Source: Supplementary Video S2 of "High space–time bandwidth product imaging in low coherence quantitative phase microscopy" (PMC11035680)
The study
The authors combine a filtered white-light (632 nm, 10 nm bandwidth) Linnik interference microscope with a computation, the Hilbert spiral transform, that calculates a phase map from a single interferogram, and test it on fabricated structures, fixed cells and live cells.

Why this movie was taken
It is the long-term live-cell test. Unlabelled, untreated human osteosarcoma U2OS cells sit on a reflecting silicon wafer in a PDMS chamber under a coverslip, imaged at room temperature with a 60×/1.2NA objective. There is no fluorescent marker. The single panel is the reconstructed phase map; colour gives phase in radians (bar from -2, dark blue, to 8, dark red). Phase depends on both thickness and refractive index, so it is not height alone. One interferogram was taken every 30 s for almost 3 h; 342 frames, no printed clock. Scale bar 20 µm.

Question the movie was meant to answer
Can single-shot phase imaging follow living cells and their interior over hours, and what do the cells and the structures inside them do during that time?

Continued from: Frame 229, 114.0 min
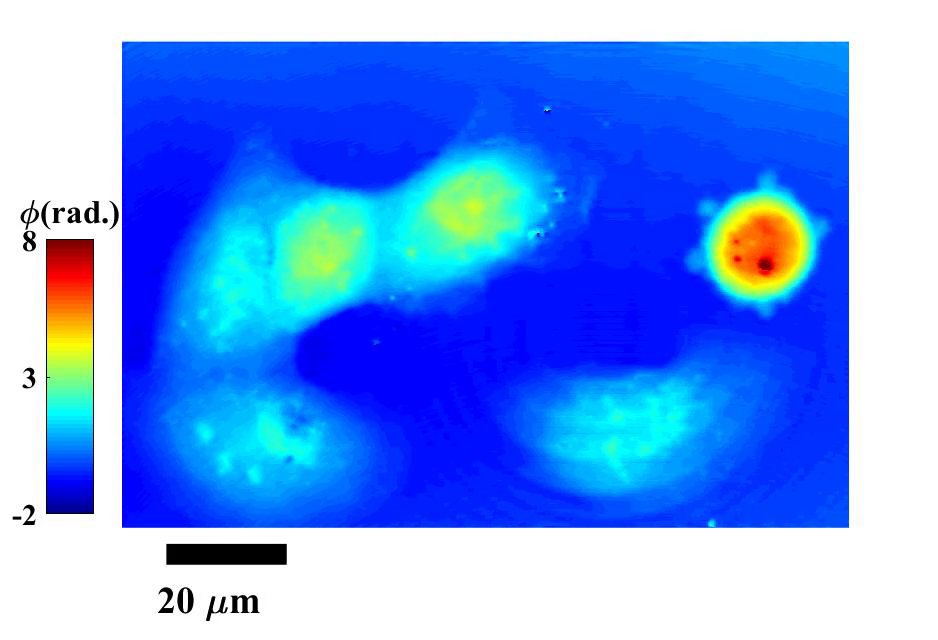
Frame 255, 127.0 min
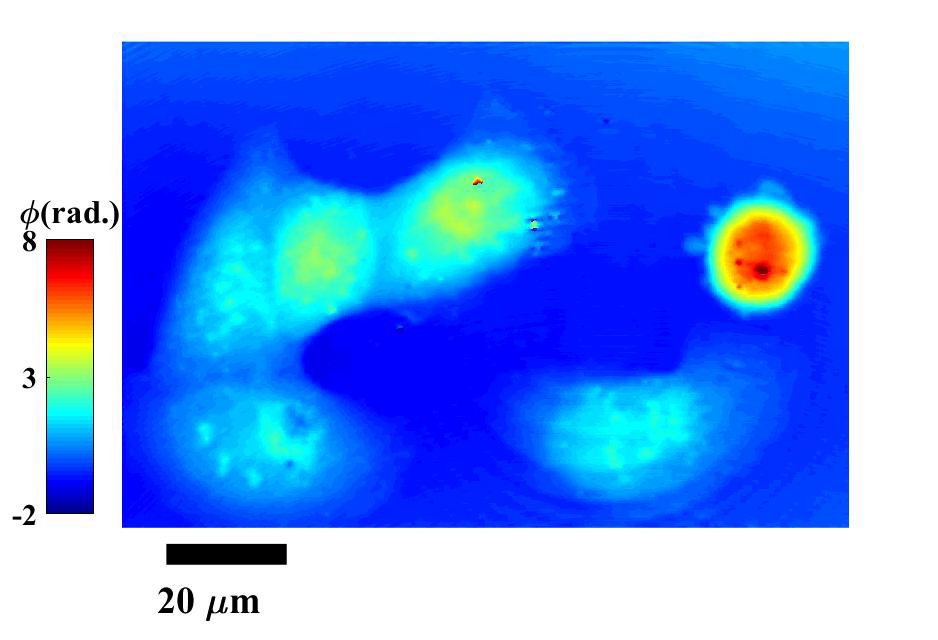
The central spread cell is reshaping its thin margins while its body stays put. The ragged skirt along its lower edge, still present at 114 min, shrinks until that edge is smooth by about 120 min, probably as actomyosin pulls weakly attached membrane back. Beyond its edge granules, the faint ridge gives way to a rounded lamella by 118.5 min that then fades; such brief extension and collapse supports a ruffling margin. The upper projection blunts, then becomes pointed again. The speck that flips from low to high phase in its body holds one image position while the cell drifts, so it is an optical blemish, not a granule.

The elongated cell gains perhaps another 1 µm of the gap, and its attached neighbour's core dims slightly further.

The isolated cell keeps blebbing: broad blebs at the lower left and right at 116 min subside, large ones crowd the top from about 123.5 to 126 min, and others stand at the left and top by 127 min. Its body turns slightly oval once more at about 123-127 min, still without a furrow, which fits fluctuating cortical tension. The lower left cell's vacuole-like patch stays compact but slightly shallower in phase, so it may be filling or shrinking a little.

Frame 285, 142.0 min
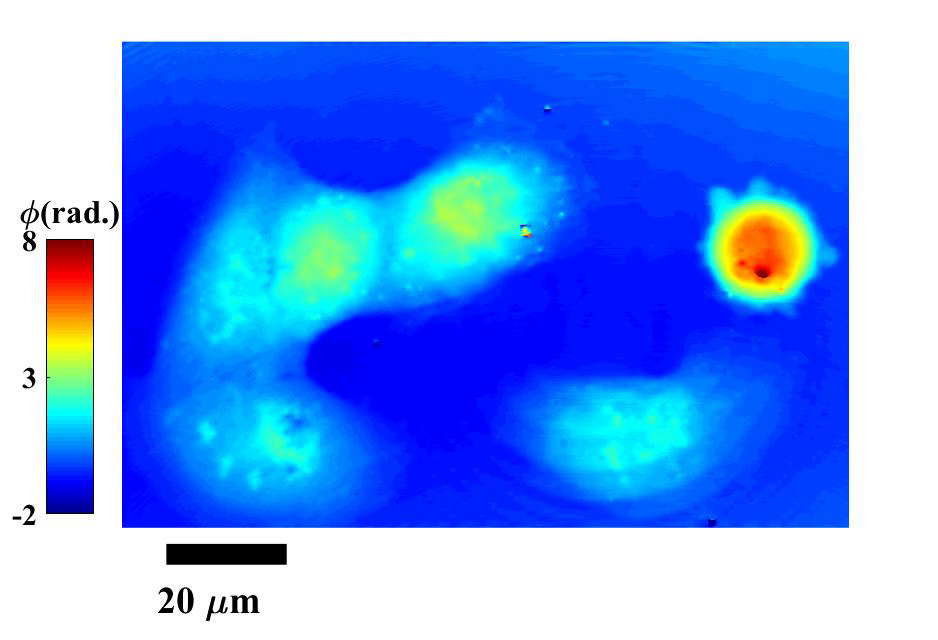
The isolated rounded cell keeps its cortex turning over, with several blebs now active at once. It extends blebs at the top and lower right by 129.5 min and a pair beneath by 132 min. A large one stands at the lower left by 134.5 min and is smaller by 137 min, when a broad one occupies the left side. By 142 min new ones crowd the upper left, top and right. Its body becomes slightly rounder with no furrow, so cortical tension probably evens out while local failures continue. Its main granule moves from about 3 to 4 µm off-centre, perhaps through cytoplasmic flow or slight rotation.

The central spread cell's upper projection broadens at 139.5 min and is fainter and ragged by 142 min, probably a ruffling membrane on a weak adhesion. Its brightest edge granule holds its place near the lower right margin, unlike the flickering blemish in its body.

The elongated cell gains less than 1 µm in the gap beyond drift, so its spreading has slowed. The lower cells stay anchored, though the vacuole-like patch looks ragged again, probably through focus or phase-recovery variation.

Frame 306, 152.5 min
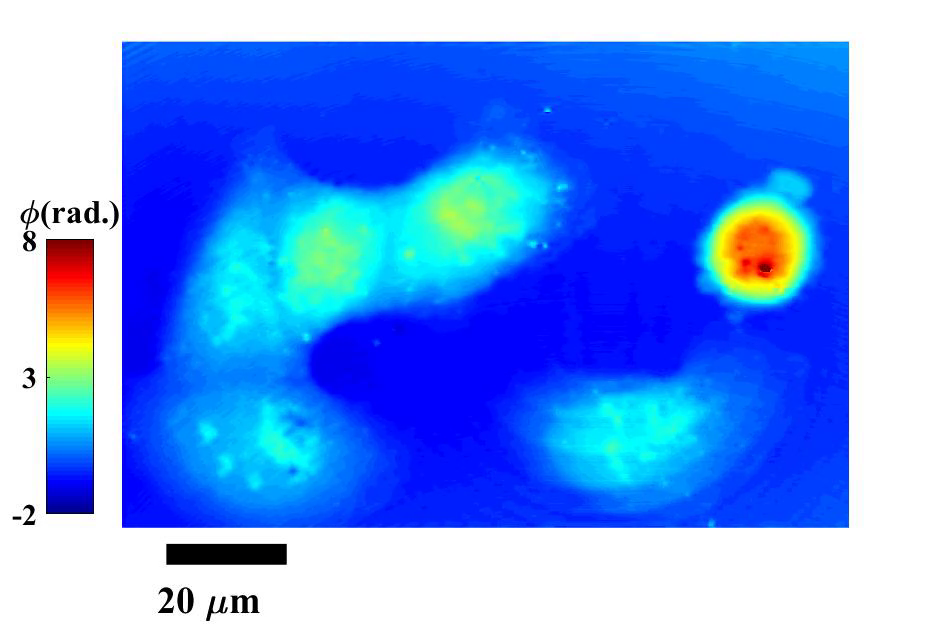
The isolated rounded cell produces one of its largest blebs of the movie. It first cycles through smaller ones: on the right and lower right at 144 min, underneath at 147 min, then at the top and right by 149 min, with only small knobs left at 151 min. A small knob at the upper right at 152 min swells within 30 s into a lobe about 7 µm long. Its low phase suggests a thin or dilute protrusion. Such rapid growth fits cytoplasm flowing into membrane freed from the cortex. The body keeps its size and high phase, with no furrow, so this is not evidence of rupture or division. Two granules beside the main one become more distinct, through slight rearrangement or focus.

The central spread cell's brightest edge granule moves about 3 µm toward its lower margin between about 146.5 and 149.5 min, beside a second granule that barely moves, so it is displaced on its own, by motors or local membrane flow. The pointed upper projection persists, then fades by 152.5 min, consistent with a weakly held, ruffling margin. The elongated cell advances less than 1 µm into the gap, so spreading remains slow. The lower cells stay anchored, and the vacuole-like patch persists.

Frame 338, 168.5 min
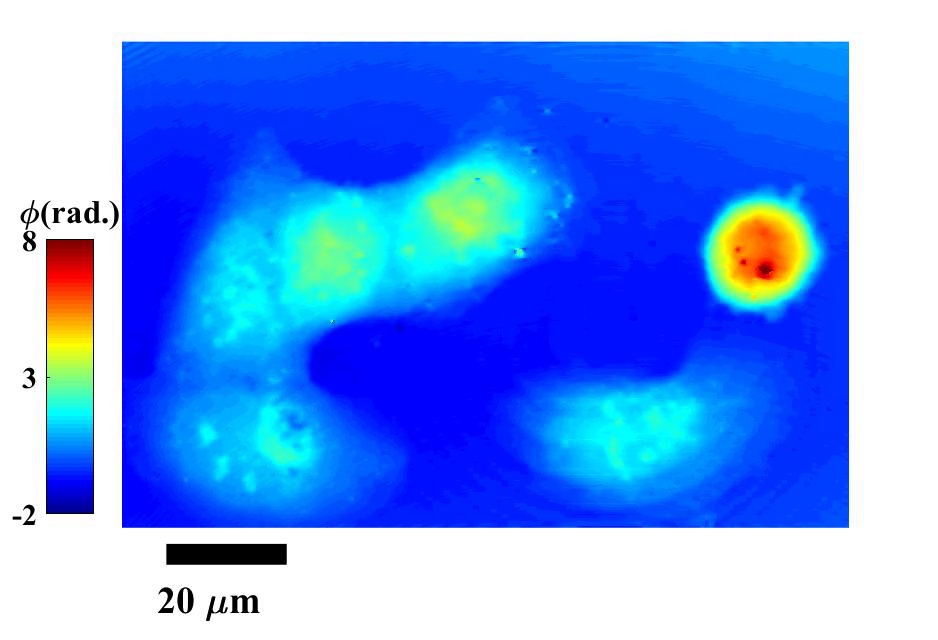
The isolated rounded cell retracts its largest bleb within 2.5 min and keeps blebbing, so that lobe did not begin a rupture. A large lobe swells at the lower right by 157 min and another at the upper right by 159 min. Small ones remain at 160.5 min, then fresh ones stand at the upper left and right by 161.5 min and a pair at the top by 164.5 min; a rounded lobe at the upper right at 166 min is reduced to a narrow projection by 168.5 min. The body stays round and dense without a furrow, so cortical repair probably still matches cortical failure. Its main granule stays 3-4.5 µm off-centre with its smaller neighbours.

The lower left cell pushes part of its thin right-hand skirt out by about 2-3 µm into a blunt point, clearest at 168.5 min. Its dense interior and vacuole-like patch stay put, and this margin reached about as far early in the movie, so a local lamella fluctuating around an anchored cell is likelier than migration.

The central cell's brightest edge granule moves about another 4 µm along the lower margin between 153.5 and 155.5 min, again probably by motors or local membrane flow. Its upper projection returns by 155-158 min, supporting a ruffling margin. The other spread cells remain anchored.

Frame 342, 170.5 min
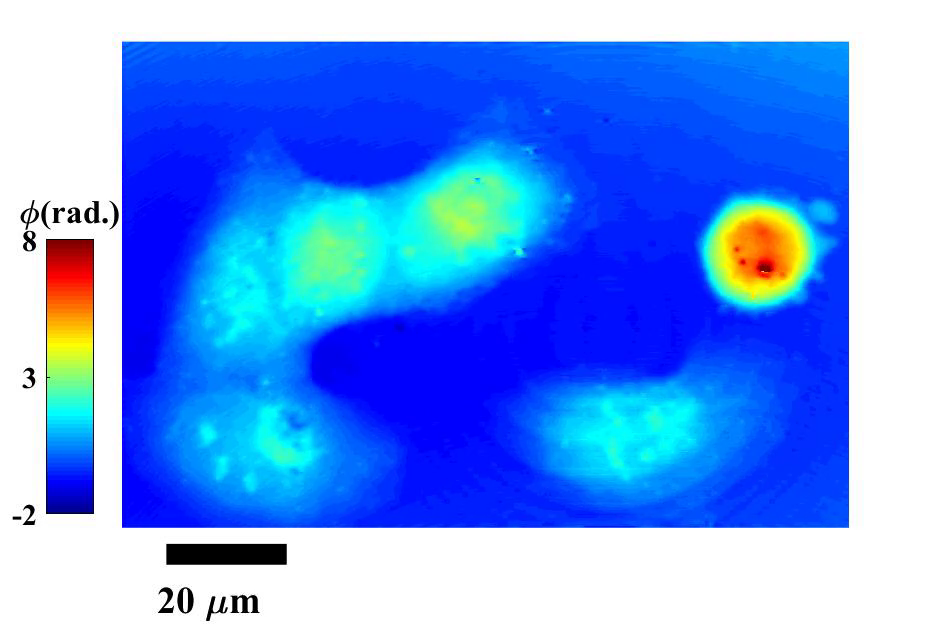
The isolated rounded cell ends the movie still blebbing, in another fast burst. A small knob at its lower right at 169.5 min subsides as a projection extends from the right side at 170 min. Thirty seconds later that projection has shortened to a point, and a separate rounded lobe, about 4-5 µm across and low in phase, stands at the upper right where the rim was nearly smooth. That speed again suggests dilute cytoplasm flowing into detached membrane. The band between lobe and body keeps a phase well above the medium, so a neck probably remains, but a shed vesicle lying against the cell cannot be excluded. The body stays round and dense without a furrow, so mitosis looks less likely after almost 3 h, though failed attachment and early death remain open.

A small spot at the attached cell's lower margin flickers: it is clear at 169 min, nearly lost at 169.5 min, and one stands 2-3 µm farther inward at 170.5 min. Because it cannot be followed between frames, a different granule or a phase-recovery fault is as likely as transport. The lower left cell's blunt point persists, and the spread cells stay anchored.

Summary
A U2OS cell's shape balances adhesion and actin-driven spreading against cortical contraction, and the label-free phase here shows where material is piled up or thinned. The isolated rounded cell bleb-cycled throughout. Most projections lasted about 1-2 min (a large one from 35 to 37.5 min), with bursts at 85, 123-126, 152.5 and 170.5 min, and they reached somewhat farther late in the movie. It turned slightly oval and rounded up again several times (near 50, 76 and 125 min) but never spread or divided, so its cortex probably kept failing and rebuilding locally.

The attached rounded cell flattened, its central phase falling from about 5.7 to 2.8 radians, gradually from the start and fastest between 40 and 85 min. The elongated cell beside it also thinned, and from 10-20 min its lower margin crept into the gap at about 0.15 µm per minute, gaining up to about 14 µm beyond drift and meeting the lower left cell, then slowing after about 125 min. Part of that margin may belong to the flattening cell. The central cell ruffled and lost its ragged lower skirt by 120 min. The lower cells stayed anchored, apart from small fluctuations of the left one's skirt.

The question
The movie answers it partly. For whole cells it is clear: all six remain traceable for almost 3 h, and comparing 0, 77.5, 127 and 170.5 min shows one cell flattening, a margin advancing and one cell staying round. Fast surface events are followed too, as at 35-37.5, 84-86 and 152-155 min, although 30 s sampling misses their onset.

For the interior the answer is better for large granules than for fine structure. The isolated cell's main granule can be followed throughout: it stays about 1-2 µm from the centre until 80 min, then shifts to 3-4.5 µm. The lower left cell's dense patches stay in place. At the central cell's edge a bright granule moved about 5.5 µm in 3.5 min (97.5-101 min), and the brightest granule there moved again at 146.5-149.5 and 153.5-155.5 min, which fits transport or margin flow, though the identity across the whole movie is uncertain. A flickering speck in that cell's body is an optical blemish, focus varies, and phase alone identifies neither organelles nor molecules.

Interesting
First, the isolated cell blebbed for almost 3 h while staying round and dense. This could mean failed attachment, stress or slow death; arrested mitosis is less likely. I am confident of the surface turnover but not of the cause. Its granule's drift off-centre may mean the weakly held body slowly rolled. Caspase and annexin V reporters, a DNA dye, and ROCK or myosin inhibition at 37 °C would separate these.

Second, the attached and elongated cells' joint area grew by about 30% as their mean phase fell by about 30%, while phase integrated over that area fell only about 8%, no more than in the isolated cell. Material was therefore spread out rather than lost. Late attachment or a recent division could explain the spreading; swelling would conserve integrated phase too, so a volume marker is needed, with membrane and actin labels to show which cell owns the margin.

Third, a compact low-phase patch beside the lower left cell's dense centre persisted throughout, becoming slightly shallower after 120 min. It moves with the cell, so I favour a real structure, perhaps a vacuole cluster. The three compact dense patches nearby could be nucleoli, which in other human cells are denser than nucleoplasm and cytoplasm (PMC7732746), but this is a guess. Focus stacks, a DNA or nucleolar dye, and dextran or lysosome dyes would test both.

